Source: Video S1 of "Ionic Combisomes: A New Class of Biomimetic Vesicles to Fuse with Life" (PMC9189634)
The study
The authors make cell-sized synthetic vesicles, called i-combisomes, by letting comb polymers self-assemble in water. Each polymer has a water-loving zwitterionic backbone to which water-repelling double-tailed side chains (didodecyl hydrogen phosphate) are attached by ionic bonds. They compare the physical properties of these membranes with those of lipid vesicles (liposomes) and block-copolymer vesicles (polymersomes).

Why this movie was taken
It belongs to the part of the study on the mechanical properties of the membrane. It appears to be a single-plane confocal fluorescence time-lapse of a giant i-combisome in water; no living cells are present. Red marks the membrane; the dye is not stated for this movie (elsewhere the authors use nile red or a rhodamine-labelled lipid), nor is the exact polymer composition. Single panel; 61 frames, about 0.78 s apart, from 0 to 46.62 s by the printed clock. Scale bar 3 µm.

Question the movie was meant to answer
How does the outline of the vesicle membrane behave over tens of seconds, and does its shape change?

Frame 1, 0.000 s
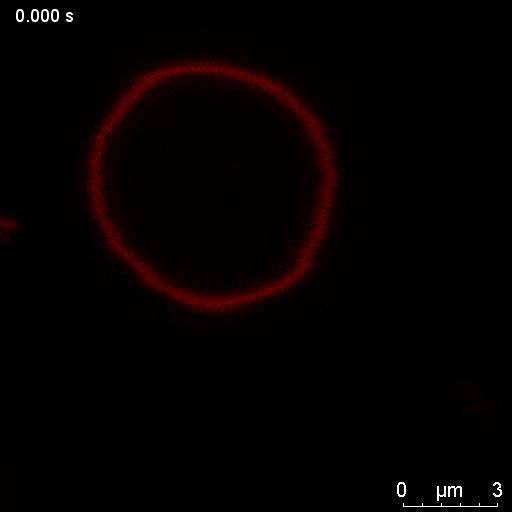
The i-combisome is a closed synthetic membrane around a water-filled lumen. Its comb polymers expose zwitterionic backbones to water and bury the double dodecyl tails, which ionic bonds hold to the backbone. No cytoskeleton, motor or energy source is present, so any spontaneous shape change must come from thermal energy, flow or osmotic imbalance. In lipid vesicles, a soft bilayer with low tension and more area than its enclosed volume requires undulates continually under thermal kicks, whereas thick, stiff polymersome membranes usually fluctuate less. The movie probes where this polymer membrane falls by following its outline for tens of seconds.

At the start the vesicle is intact and about 7.6 µm across. The membrane dye forms one continuous rim of fairly even brightness around a dark lumen, with no gap, bud or obvious dye-rich domain in this plane. The contour is not a perfect circle: it bulges at one flank, straightens beside it and bends more sharply lower down, with another flattened stretch on the opposite lower side. A taut, pressurised vesicle should be rounder, so this membrane probably has slack area and is caught mid-undulation. One frame cannot exclude a fixed deformation, or slight distortion from motion during the scan; later frames will show whether the bends move.

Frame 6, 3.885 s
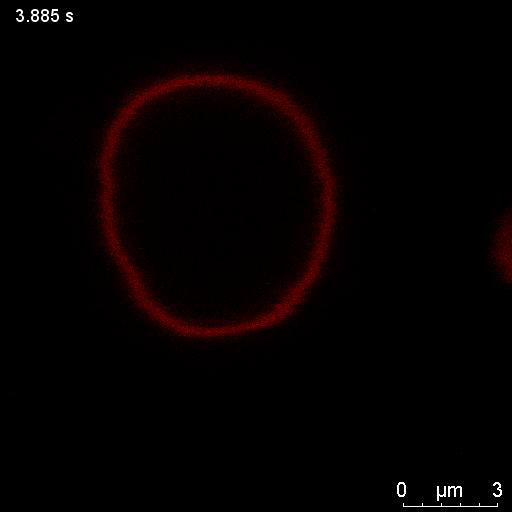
The membrane is fluctuating. The bends seen at the start were not a fixed deformation, since flattened stretches and blunt corners appear, vanish and re-form elsewhere from one frame to the next. Within a second the vesicle lengthens slightly and gains a corner on its lower flank. It is rounder again by about 1.5 to 2.3 s, then lengthens to its present oval, roughly 8.1 by 7.1 µm, with a flat lower flank.

This back-and-forth fits thermal undulation of a soft, low-tension membrane with some slack area. For a lipid-like bending stiffness and this radius, water drag should let the longest waves relax within about a second, so shapes 0.78 s apart should be largely renewed, as they are here. The rim stays continuous around a dark lumen, so the membrane bends without visible rupture. Flow could contribute to the current elongation. The vesicle also wanders by a few tenths of a micrometre between frames, so motion while it is scanned can add steps to the contour and change its apparent length by about 0.2 µm, but not by the 0.7 µm it gains between 2.3 and 3.9 s.

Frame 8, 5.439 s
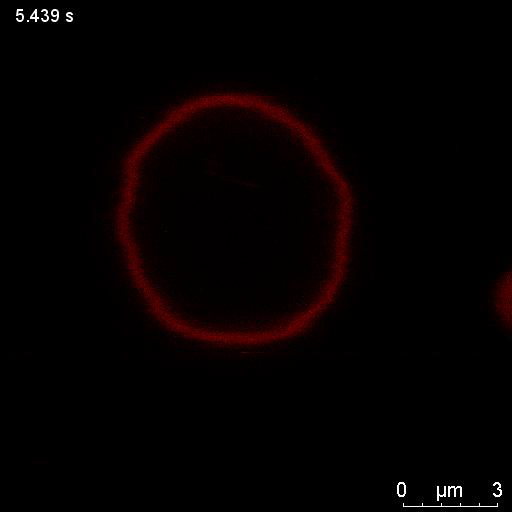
The membrane keeps undulating, and shorter-wavelength bends now show more clearly on top of the broad ones. The oval of 3.885 s loses more than half its elongation within one frame and tilts, leaving a section about 7.7 µm along a diagonal and 7.1 µm across. By 5.439 s the vesicle stands upright again (about 7.6 by 7.1 µm) and is faceted: two opposing shoulders have formed on its upper half, joined to the top by straighter stretches. The quick loss fits a soft membrane trading slack area among bending modes, but the partial return along nearly the old axis leaves room for a lasting cause, such as a slightly elongated resting shape or weak shear. Shorter waves cost more bending energy but relax faster, so some may change while the image is scanned, exaggerating the corners.

The section also looks about 7% smaller than at 3.885 s. Lumen loss this fast is unlikely; slack probably shifted out of plane, the focus caught a different slice, or motion during the scan altered the apparent length. The vesicle drifts about 0.8 µm, and a neighbouring object moves farther the same way, suggesting gentle flow. A faint dye-bearing fleck shows within the outline, probably a stray body in the lumen or just out of plane. The rim remains unbroken.

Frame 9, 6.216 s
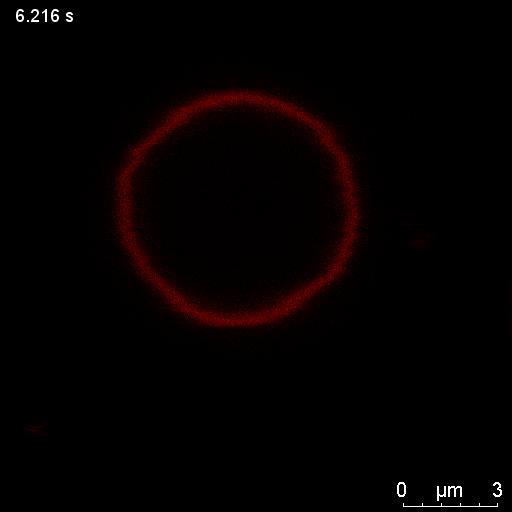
The membrane has again swapped one set of bends for another within a single frame. The elongation seen at 5.439 s is gone: the vesicle shortens by about 0.5 µm, its lower pole rising while the upper pole stays almost in place, and leaves a nearly round section about 7.3 by 7.1 µm. The vesicle's centre also moves about 0.4 µm, so movement against the scan may account for part of the shortening. The flattened upper flank has rounded outward, whereas both lower flanks have straightened, one becoming almost flat to faintly concave beside a new blunt corner. The straight stretch on the opposite upper flank persists, so not every bend was renewed.

Inward and outward movements at different places fit thermal bending modes redistributing slack area better than uniform shrinkage or swelling. A locally flat or inward-curving membrane also suggests low tension, since strong inflation would push it outward. The section is roughly 6% smaller, but again this probably reflects out-of-plane bending, a focus shift or scan motion rather than lumen loss. The rim remains continuous, with no visible pore or bud.

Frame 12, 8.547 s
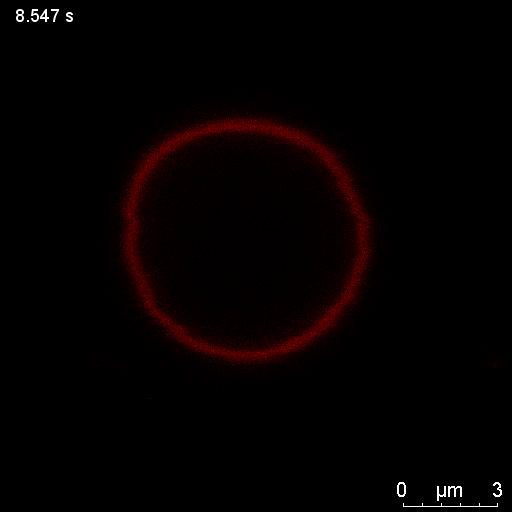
The membrane keeps undulating, and the regrowth of its section supports the view that the earlier apparent shrinkage was not lumen loss. From about 7.2 by 7.0 µm, the vesicle becomes slightly tall by 7.770 s (about 7.4 by 7.5 µm), then nearly round again at about 7.4 by 7.3 µm. Slack area moving in and out of this plane, or a focus change, explains such reversals better than water crossing the membrane.

Even the straight upper flank that outlasted the previous exchange rounds out by 6.993 s, and the opposite lower flank follows more gradually. Meanwhile the other upper flank flattens, then by 8.547 s runs straight into a new blunt corner at the side. This mixed persistence fits thermal modes relaxing at different rates, although scanning a moving vesicle may sharpen the small kinks.

The vesicle also shifts about 0.7 µm in the last step, roughly twice the typical Brownian step per axis expected at this size in water, so weak flow may contribute. The rim stays continuous throughout.

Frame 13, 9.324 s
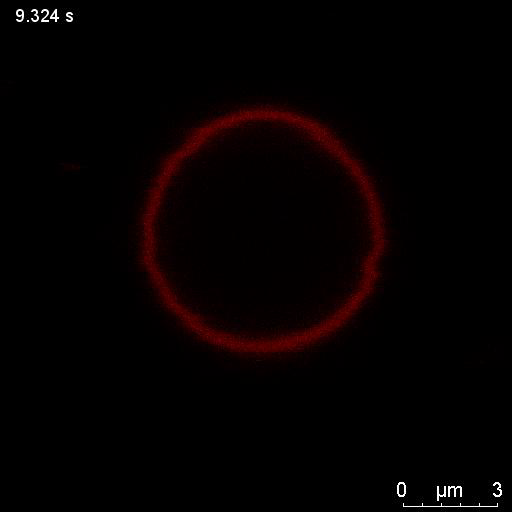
The membrane keeps renewing its bends while the vesicle's overall size hardly changes. The section is nearly round, about 7.3 by 7.3 µm against 7.4 by 7.3 µm before, so this step gives no sign of net lumen loss or sustained stretching. The straight upper flank bows outward again and its blunt side corner is lost, while the opposite upper flank, smoothly rounded before, flattens and gains a shallow indentation. This local exchange still fits a soft, low-tension membrane redistributing a little slack area among thermal bending modes.

The sharpest kinks deserve less weight. The side corner at 8.547 s, described earlier as a membrane bend, was matched by a small step on the opposite flank at the same height, so it was probably at least partly whole-vesicle motion during scanning. The new notch on the lower side may have a similar origin. The vesicle moves about 0.6 µm overall, and its rim remains continuous.

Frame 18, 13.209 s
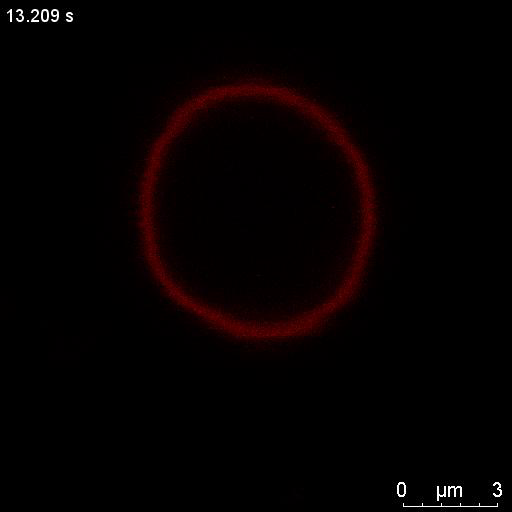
The membrane holds a similar broad deformation for several frames while its finer bends keep changing. By 10.101 s the round section has become a slightly tall oval, and it stays about 6 to 10% longer than wide in every frame up to the present 7.8 by 7.1 µm. Section area varies only within about 5%, suggesting redistributed shape rather than swelling or leakage.

A very soft, low-tension membrane could relax its longest wave slowly. But most sections since the start have been longer along nearly this same direction, so a lasting bias is at least as likely: a slightly elongated resting shape, weak flow, or a small stretch of the image along one axis. Fluctuations would then ride on that bias, and the oval need not be a single bending wave living for 3 s. Whole-vesicle motion during scanning can lengthen or shorten single frames, but is less likely to hold the oval, since the drift reverses without removing it.

On top of this, the upper flank dents inward beside a blunt corner at 12.432 s, then rounds out in one frame, while the lower flank on that side stays flattened. The rim remains unbroken.

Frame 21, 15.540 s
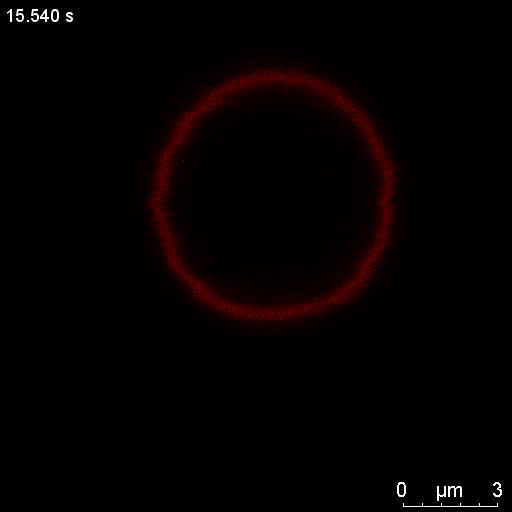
The oval relaxes toward a sphere as the membrane redistributes its slack area. At 13.986 s the vesicle is still oval, now clearly tilted, with one upper flank and the opposite lower flank both flattened. By 14.763 s the upper flank has bowed outward while the lower flank keeps a shallow kink, and by 15.540 s the section is nearly round, about 7.6 by 7.4 µm. The broad deformation therefore held for about 4 to 5 s and was reversible.

A spontaneous return over about two frames fits thermal bending of a soft, low-tension membrane and argues against plastic deformation. It does not show that one bending wave lasted the whole episode, because a fluctuation toward round can briefly cancel a lasting elongation along the same axis. Fading flow remains possible. The small side notches now visible deserve little weight, since the vesicle moved about 0.5 µm in the last step.

Small dye-bearing bodies, probably stray polymer assemblies, drift past below at 13.986 and 14.763 s. The rim stays continuous, with no sign that the vesicle shed them.

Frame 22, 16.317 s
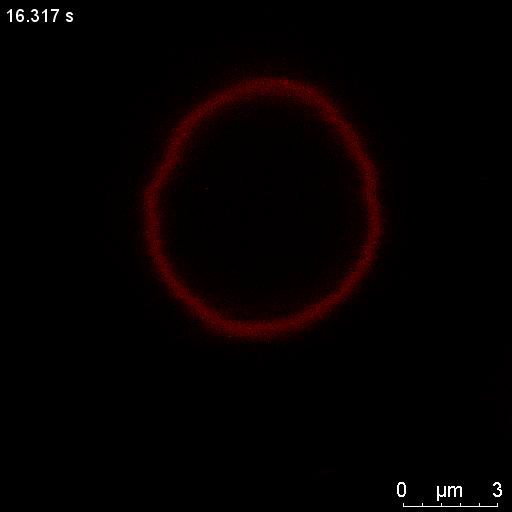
The membrane elongates again within one frame, so the near-round section at 15.540 s was a passing shape rather than a lasting return to a sphere. The vesicle goes from about 7.5 by 7.3 µm to about 7.7 by 7.1 µm, its long axis again running roughly from top to bottom. Section area hardly changes, which points to bending rather than to swelling or lumen loss.

Thermal energy can re-excite the longest bending mode of a soft membrane. The return of a similar long axis also allows for a slightly elongated average shape with spare area, or weak flow, since the vesicle drifts about 0.5 µm.

Shorter bends are renewed too: one upper flank straightens into a blunt side corner, while the opposite side gains a shallow dent above a bulge. These side bends push outward in opposite directions, unlike the matched step at 8.547 s, so simple sideways motion during scanning does not explain them. The rim remains continuous.

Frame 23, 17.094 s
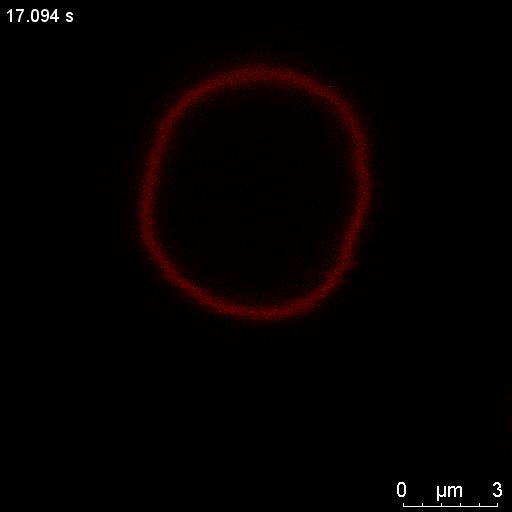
The broad elongation persists while the membrane renews its shorter bends, so the two kinds of deformation again run on different timescales. The vesicle is still about 9% taller than wide (roughly 7.6 by 6.9 µm), yet the blunt side corner of 16.317 s has smoothed away as the flank above it bows outward. Across the vesicle, the dent above the bulge is gone: the membrane pushes out into a shoulder higher up and pulls in by roughly 0.3 µm on the lower flank, which is now nearly straight.

Opposite displacements on the same side, after allowing for the 0.5 µm drift, fit fast short-wavelength thermal bending on a slower long mode in a soft, low-tension membrane. Drift or uniform shrinkage would not produce this pattern, though weak flow could help maintain the elongation. The lower flank below the lost corner stays flattened, so renewal is partial. The section is only about 4% smaller, within earlier reversible changes, and the rim remains unbroken.

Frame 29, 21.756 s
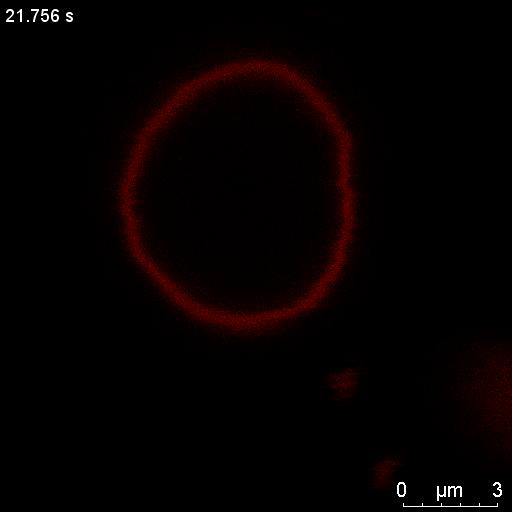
The membrane holds its broad elongation and, after about 18.6 s, deepens it, while shorter bends keep coming and going. The vesicle stays taller than wide in every frame and reaches about 8.1 by 7.0 µm, its most elongated shape so far. This episode has already lasted over 5 s along a similar axis, which strengthens the case for a slightly elongated average shape with spare area, with thermal bending on top. Weak flow could also bias it.

The finer bends are less durable: a flattened upper flank at 17.871 s rounds out within one frame, a lower-side kink follows at 18.648 s, and now a blunt corner sits above a shallow inward stretch on one flank. Such inward curvature again suggests low tension, although the tiny step within it may be scan motion.

The section is about 6% larger than at 17.094 s, close to its size at 3.885 s, so slack returning to this plane, a focus shift or scan motion is likelier than swelling. The rim stays continuous; stray dye-bearing bodies and a blurred larger object nearby make no visible contact.

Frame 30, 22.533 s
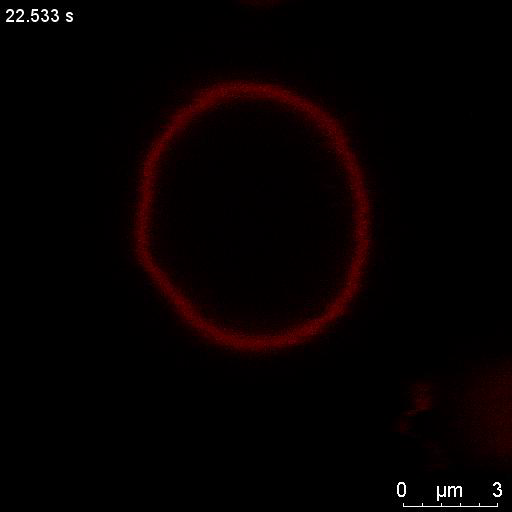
The membrane keeps its strongest elongation while its finer bends are partly renewed. The vesicle again measures about 8.1 by 7.0 µm, so neither its long axis nor its section area changes noticeably. The section regained by 21.756 s was therefore not a one-frame distortion.

The blunt corner and shallow inward stretch on one flank have bowed outward into a smooth curve. The opposite side, more evenly rounded before, now has a straighter upper stretch and a blunt corner leading into a flattened lower flank. That lower flank was already fairly flat, so the renewal is again partial. This fits fast short-wavelength thermal bending on top of a longer-lasting broad elongation in a soft, low-tension membrane.

The vesicle drifts about 0.8 µm, mostly along its long axis. That is a long but not exceptional Brownian step for a vesicle this size in water, though weak flow could add to it. Motion during scanning could change the apparent length by a few per cent, too little to explain the roughly 15% elongation. The rim remains continuous.

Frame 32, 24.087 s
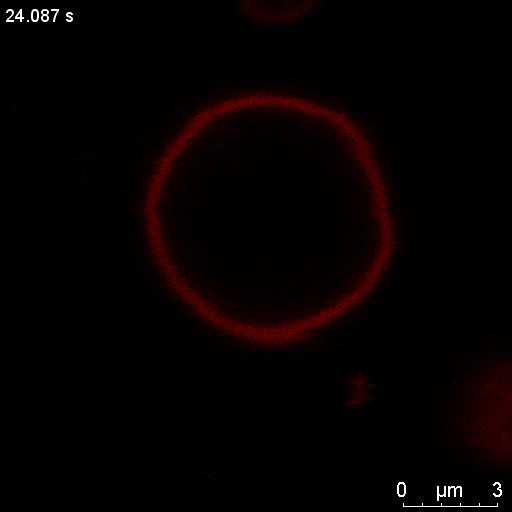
The membrane gives up its strongest elongation and returns to a nearly round section within about 1.6 s. The vesicle goes from about 8.1 by 7.0 µm through 7.8 by 7.3 µm to about 7.5 by 7.5 µm, shortening as it widens. Section area falls by only about 4%, so the membrane is mainly redistributing its shape, with no sign of lumen loss. This ends an elongated episode of about 7 s. One round section shows that the elongation is not rigid, but does not remove the bias: sections so far average about 6% longer along the same direction. Thermal bending about a slightly elongated average shape explains both the long episode and this quick return, though weak flow, vesicle rotation or a slight image stretch could contribute.

Shorter bends persist as the elongation relaxes. At 23.310 s one flank carries a shoulder above a shallow dent; by 24.087 s a blunt upper corner and a side bulge stand there, joined by a straighter stretch. This roughness fits low tension, although scan motion may sharpen the smallest steps. The opposite lower flank stays fairly flat. The rim remains continuous.

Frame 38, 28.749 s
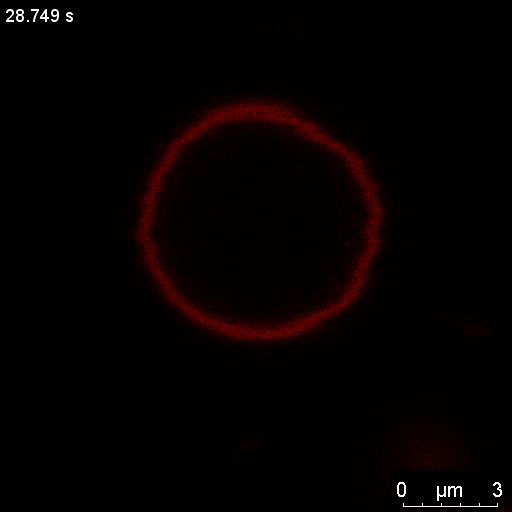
The membrane keeps undulating, but its broad deformation now changes direction quickly instead of holding one axis. The oval tilts toward one upper flank at 25.641 s, stands upright at about 7.7 by 7.3 µm by 26.418 s, gives way to a nearly round section with one pointed side at 27.195 s, stretches along the opposite diagonal at 27.972 s, and shortens to about 7.4 by 7.2 µm by 28.749 s. This changing orientation fits thermal excitation of differently oriented long bending modes and weakens the case for a steady aligning flow. It also shows that an oval need not hold its axis for several seconds.

Shorter bends rise and fade too. An inward stretch above a side bulge at 27.972 s is replaced by a flattened, faintly dented upper flank, again suggesting low tension. That dent has no counterpart across the vesicle, whereas the small side steps at mid-height roughly match, so scan motion probably explains those.

The section is about 7% smaller than at 24.087 s, within earlier reversible changes and probably a different slice or scan motion. The rim stays continuous.

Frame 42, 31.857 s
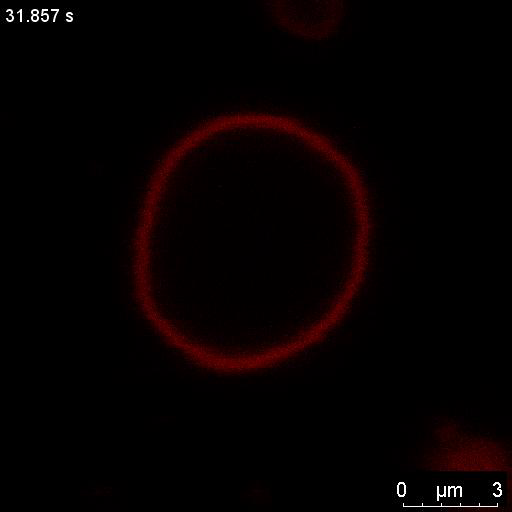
The membrane first reshuffles short bends on a fairly round section, then puts its slack back into one broad oval within a single frame. Through 31.080 s the section stays within about 7.1 to 7.4 µm in width and height, while one upper flank dents inward at 29.526 s, bulges to a blunt corner at 30.303 s and dents again at 31.080 s. By 31.857 s these bends have largely smoothed and the vesicle is about 7.9 by 7.0 µm, its long axis tilted.

Repeated reversal on one flank fits thermal bending of a soft, low-tension membrane, and the flattening of opposite flanks at 31.080 s was probably the oval's onset. The vesicle shifted about 0.4 µm during the last step, roughly lengthwise, so scan motion may account for some of the elongation and regained section area.

A second, smaller object at the edge of the field, seen only in part until now, shows more of itself as a dye-bearing rim around a dimmer interior, so it is probably another vesicle. It stays over 2 µm away. The rim remains continuous.

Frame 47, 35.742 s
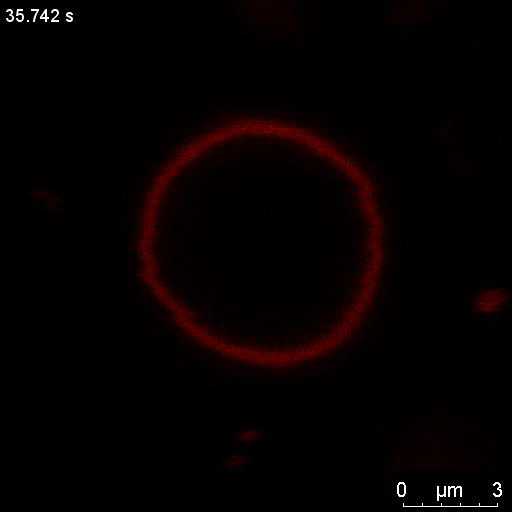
The membrane keeps its broad elongation for about 1.5 s, turns it towards the opposite diagonal, then relaxes to a round section. The oval of 31.857 s becomes upright, about 7.8 by 6.9 µm at 33.411 s, so scan motion cannot have been its main cause. By 34.188 s opposite flanks have flattened and the long axis tilts the other way. By 35.742 s the section is about 7.3 µm in both directions.

Brownian rotation of a vesicle this size should reach only about 10 degrees in 3 s, so growth and decay of differently oriented bending modes explains the turn better, though weak shear could rotate it too.

Shorter bends come and go: a straight upper flank ends in a side corner at 33.411 s, and a blunt lower corner beside a faintly inward stretch at 34.965 s rounds out in one frame. This again suggests low tension. Net drift is only about 0.3 µm, giving little support for steady flow. Section area ends nearly unchanged, and the rim remains continuous.

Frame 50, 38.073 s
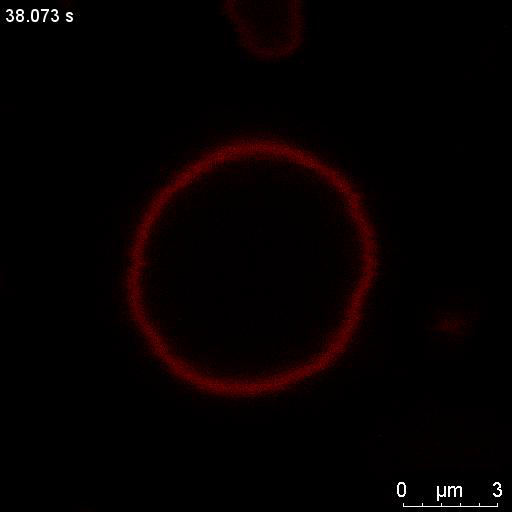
The membrane forms and loses a pronounced inward bend, then shifts slack into a tilted oval. From a round section, the vesicle lengthens to about 7.9 by 7.5 µm at 36.519 s. At 37.296 s it is nearly round overall again, but one upper flank, smoothly curved before, lies flat to faintly concave between two corners. Within one frame this flank bows outward, while the lower flank on that side dents gently inward beneath a side bulge. The current section spans about 7.9 by 7.2 µm along its tilted axes. Loss of so broad a dent in under a second fits thermal bending of a soft, low-tension membrane.

The section grows by about 11% at 36.519 s, loses that again one frame later, and is now roughly 6% larger than at 35.742 s. Such quick reversals point to slack moving out of plane, a focus shift or scan motion, not to swelling. The vesicle, a dye-bearing body and a smaller vesicle all move the same way in the last step, so weak shared flow probably contributes. That neighbour is also non-spherical, hinting at softness, but stays about 3 µm away. The rim remains continuous.

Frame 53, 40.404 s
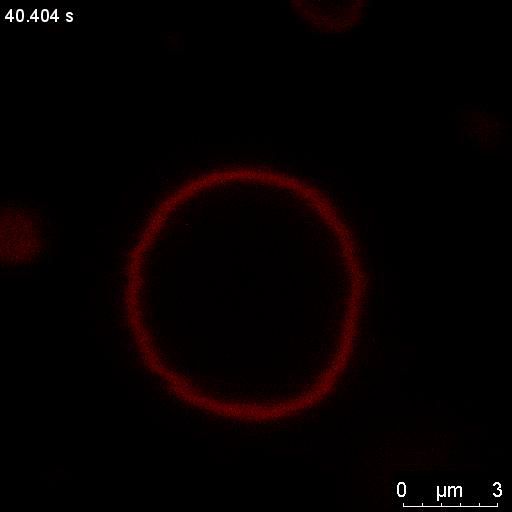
The membrane swaps bends between flanks and turns its broad oval towards the opposite diagonal. By 38.850 s the lower-flank dent has bowed outward, while the upper flank on that side lies straight above a side corner. By 39.627 s this upper flank has become a rounded shoulder and both lower flanks have flattened. In the last step the upper flank straightens again and the opposite lower flank dents inward, leaving a section about 7.6 by 7.1 µm.

Repeated reversals at one place, with renewed inward curvature, fit bending modes of a soft, low-tension membrane. Brownian rotation would be too slow, though weak shear could contribute. The section is about 5% smaller, within earlier reversible changes.

The vesicle and its smaller neighbour move apart lengthwise, so the uniform shared flow I suggested at 38.073 s does not explain this interval; separate Brownian motion or uneven flow would. A dye-filled body, perhaps a polymer aggregate or an off-focus vesicle cap, stays over 2 µm away. The rim remains continuous.

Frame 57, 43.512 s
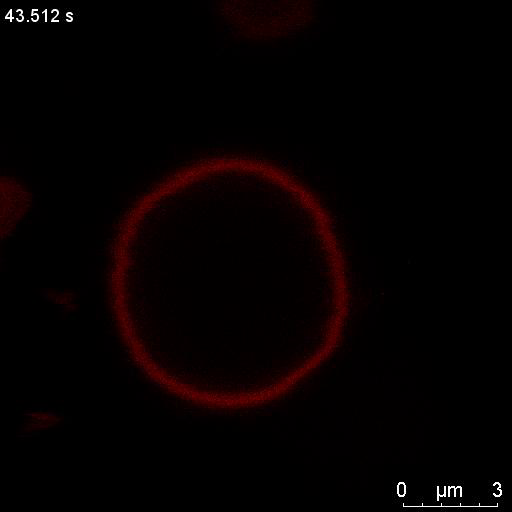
The membrane puts its slack mainly into short bends, producing a succession of faceted shapes with little net change in section. The dent on one lower flank bows outward by 41.181 s as the upper flank on that side flattens. At 41.958 s this upper flank is faintly concave, and straight stretches meet at a side corner across the vesicle. One frame later the concave flank has rounded out, while the opposite upper flank runs almost straight into that corner. By 43.512 s this flank has become a shoulder and the lower flank beneath it has flattened instead.

The vesicle, first slightly tall, becomes about 7.3 µm both ways, then about 7.5 by 7.1 µm. Alternating flanks at nearly constant section fit thermal bending of a soft, low-tension membrane. A small dye-bearing body passes within about 1 µm of the side corner, but no joining strand is visible and bends also change far from it. The smaller neighbour blurs from ring to filled patch, probably by leaving focus. The rim remains continuous.

